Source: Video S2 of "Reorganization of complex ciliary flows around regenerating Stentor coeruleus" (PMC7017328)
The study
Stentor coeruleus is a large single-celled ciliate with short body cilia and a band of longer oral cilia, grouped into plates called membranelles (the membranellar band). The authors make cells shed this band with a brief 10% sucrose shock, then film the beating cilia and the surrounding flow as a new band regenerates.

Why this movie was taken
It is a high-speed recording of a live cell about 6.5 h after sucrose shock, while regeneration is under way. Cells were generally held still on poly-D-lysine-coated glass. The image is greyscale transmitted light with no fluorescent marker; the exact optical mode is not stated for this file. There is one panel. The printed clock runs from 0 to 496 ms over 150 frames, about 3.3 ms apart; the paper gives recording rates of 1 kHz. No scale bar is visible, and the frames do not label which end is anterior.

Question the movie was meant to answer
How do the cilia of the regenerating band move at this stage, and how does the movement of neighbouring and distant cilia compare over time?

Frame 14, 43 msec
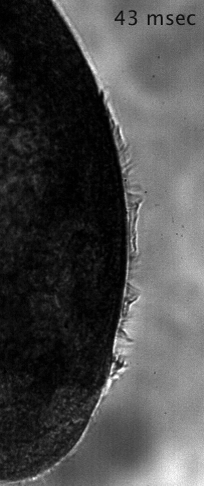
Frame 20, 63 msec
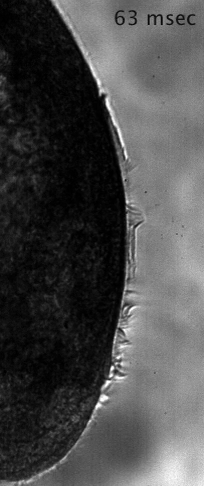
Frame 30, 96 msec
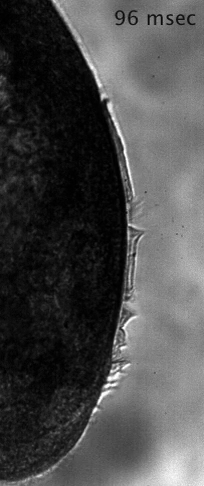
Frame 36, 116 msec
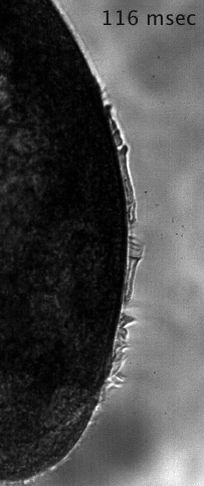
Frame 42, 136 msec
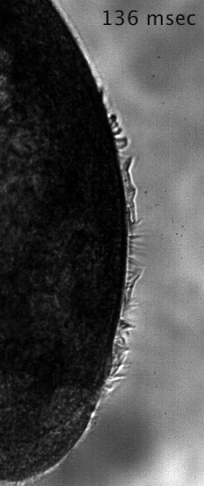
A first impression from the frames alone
Neighbouring stretches of one band beat at about 6 Hz and nearly 8 Hz across a slipping border. Seen: plates beside the notch fold at about 43, 200 and 365-380 ms. Plates just ahead keep roughly the mid-band rhythm (about 127 ms), folding again by about 193, 330 and 460 ms. The notch-side plates start out leading and end nearly half a cycle behind, and by 336 ms the fold has a sharp rear edge at the border. The faster side shows no obvious slowing as the lag grows, so coupling across the border looks weak or one-sided. Inference: the band is still a set of frequency domains, and the notch end may be younger, shorter or less connected. A finished membranellar band is normally described as carrying regular metachronal waves, and the background does not mention a stable frequency break.

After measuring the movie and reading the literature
Two beat rates in one regrowing ciliary band
In one half-rebuilt feeding band of the single-celled Stentor, the plates at one end beat about six times a second while the plates next to them beat about eight times a second, so over half a second that end goes from beating first to beating late.

When Stentor regrows its feeding band, the plates must come to beat in one travelling wave. At 6.5 hours, in the one cell filmed, they have not. The first reader noticed that plates beside the dark notch seem to beat more slowly than plates just ahead, and this holds up. First, what could not be tested: whether it lasts, whether other cells show it, and why.

With the band straightened into a strip, notch-side plates repeat every 160-165 ms and the plates ahead, through to mid-band, every 124-128 ms; autocorrelation agrees. Where the slow rhythm explains about 70% of image change, the mid-band rhythm explains 9%. Base, middle and tip give the same answer, and the folded sheet is visibly one row, so a second row in the background is unlikely. On fold onset, the notch end leads by 44 ms, then 10, then trails by 27; on fold release it goes from 3 ms ahead to 70 ms behind. Nine measurement settings give the same drift.

Three parts of the claim need trimming. The border is a ramp about 25 image rows wide, with a sharper step only in the third beat. No full slip is filmed, since one would take about 0.55 s. And three beats cannot show a stable domain, one-sided coupling, or that the end is younger.

The best reading is incomplete phase locking: local rates differ and are not levelled within the clip. The 8.5 h outer band has one rate, 46.5 ms, in 13 segments, though weaker motion over that cell body fits 43 ms and is unexplained.

The paper already says coordination at this stage is local and intermittent, citing this movie. Its Figure 3a kymograph shows zones with different stripe spacing over 5 s, but frequency by position is neither measured nor discussed. The supplement notes that band edges grow more slowly than the centre, which fits a slow end without proving it. Volvox shows the same kind of behaviour more fully: two locked groups, a mixed border and repeated slips. Zebrafish nose has frequency patches. So this is a new case of a known kind.

The least expected feature is that folding near the notch changes order, from notch-first to notch-last, over three beats; this is clear for fold onset, but release starts out nearly flat. If the notch is the posterior end, as a flipped motion map suggests, that end is not a steady pacemaker here. The authors' longer 1 kHz recordings could test both points.

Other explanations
1. Passing fluctuation: slow for these beats, re-locking later. For: 0.5 s clip; the paper says waves appear and disappear intermittently. Against: all 20 notch-side intervals are 146 ms or longer. About 40% that the difference would not last several seconds; compatible with the best explanation but not with stable domains.

2. Slow folds belong to another row or focal depth. For: transmitted light at a curved edge; no focus stack. Against: the folded sheet runs unbroken from the notch into the faster plates (frames 26-30; 68-77), and base, middle and tip agree. About 7%.

3. Cell movement, frame errors or compression. Against: plates ahead keep time in the same frames; no repeated frames. Limit: edge tracking failed at the notch itself. About 2%.

4. Smooth frequency gradient rather than two groups. For: 148, 142, 141, 132 ms through the transition. Against: fairly flat plateaus each side (160-165 and 124-128 ms). About 20%; three beats cannot separate this from locked groups with a mixed border.

5. Body cilia at the notch drive the slow end. Against: motion just above the notch (y=82-100) has a period of 130-143 ms, not 165 ms. About 5%.

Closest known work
Nearest: PMC4528573 (Volvox waves, opened). Same kind: two groups phase-locked at different mean frequencies, a transition region combining them, recurrent slip defects, and a model in which steep local frequency bias makes the defects. Differs: multicellular colony, no connection between cells, long recordings with completed slips.

PMC7017328 (source, opened). Same: local without global coordination at 6.5 h, and a kymograph with uneven rates. Differs: no frequency by position, no lag drift.

PMC9940908 (zebrafish nose, opened). Same: stable frequency patches limit synchrony to a local scale. Differs: many cells, a two-dimensional carpet; patches correspond better to single cells.

PMC8511388 (Stentor regeneration review, opened by search terms). Returned passages cover band structure and movement, with no frequency break.

PMC6097603 (chains of model cilia, phase defects; listing only), not opened.

Left as new: the measured rates, ramp and lag drift at one end of a regenerating Stentor band, in one cell.

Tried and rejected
Cell-edge tracking as a drift check failed where folded plates cover the edge (y=110, 130); it is steady at y=180-200. Tip protrusion alone was too noisy at the notch. Half-clip fits at y=106-112 were unstable (146-239 ms) and are not used. Fold crossings at y=188 gave spurious 40-93 ms intervals and are not used. The far end (y=352-382) fits 133 ms, with no clear rhythm at y=328-340: a possible third group, not claimed because the plates there are tangled. Two rates also appear in the 8.5 h frame (46.5 and 43 ms), unexplained; it weakens any claim that breaks vanish when the band is finished.

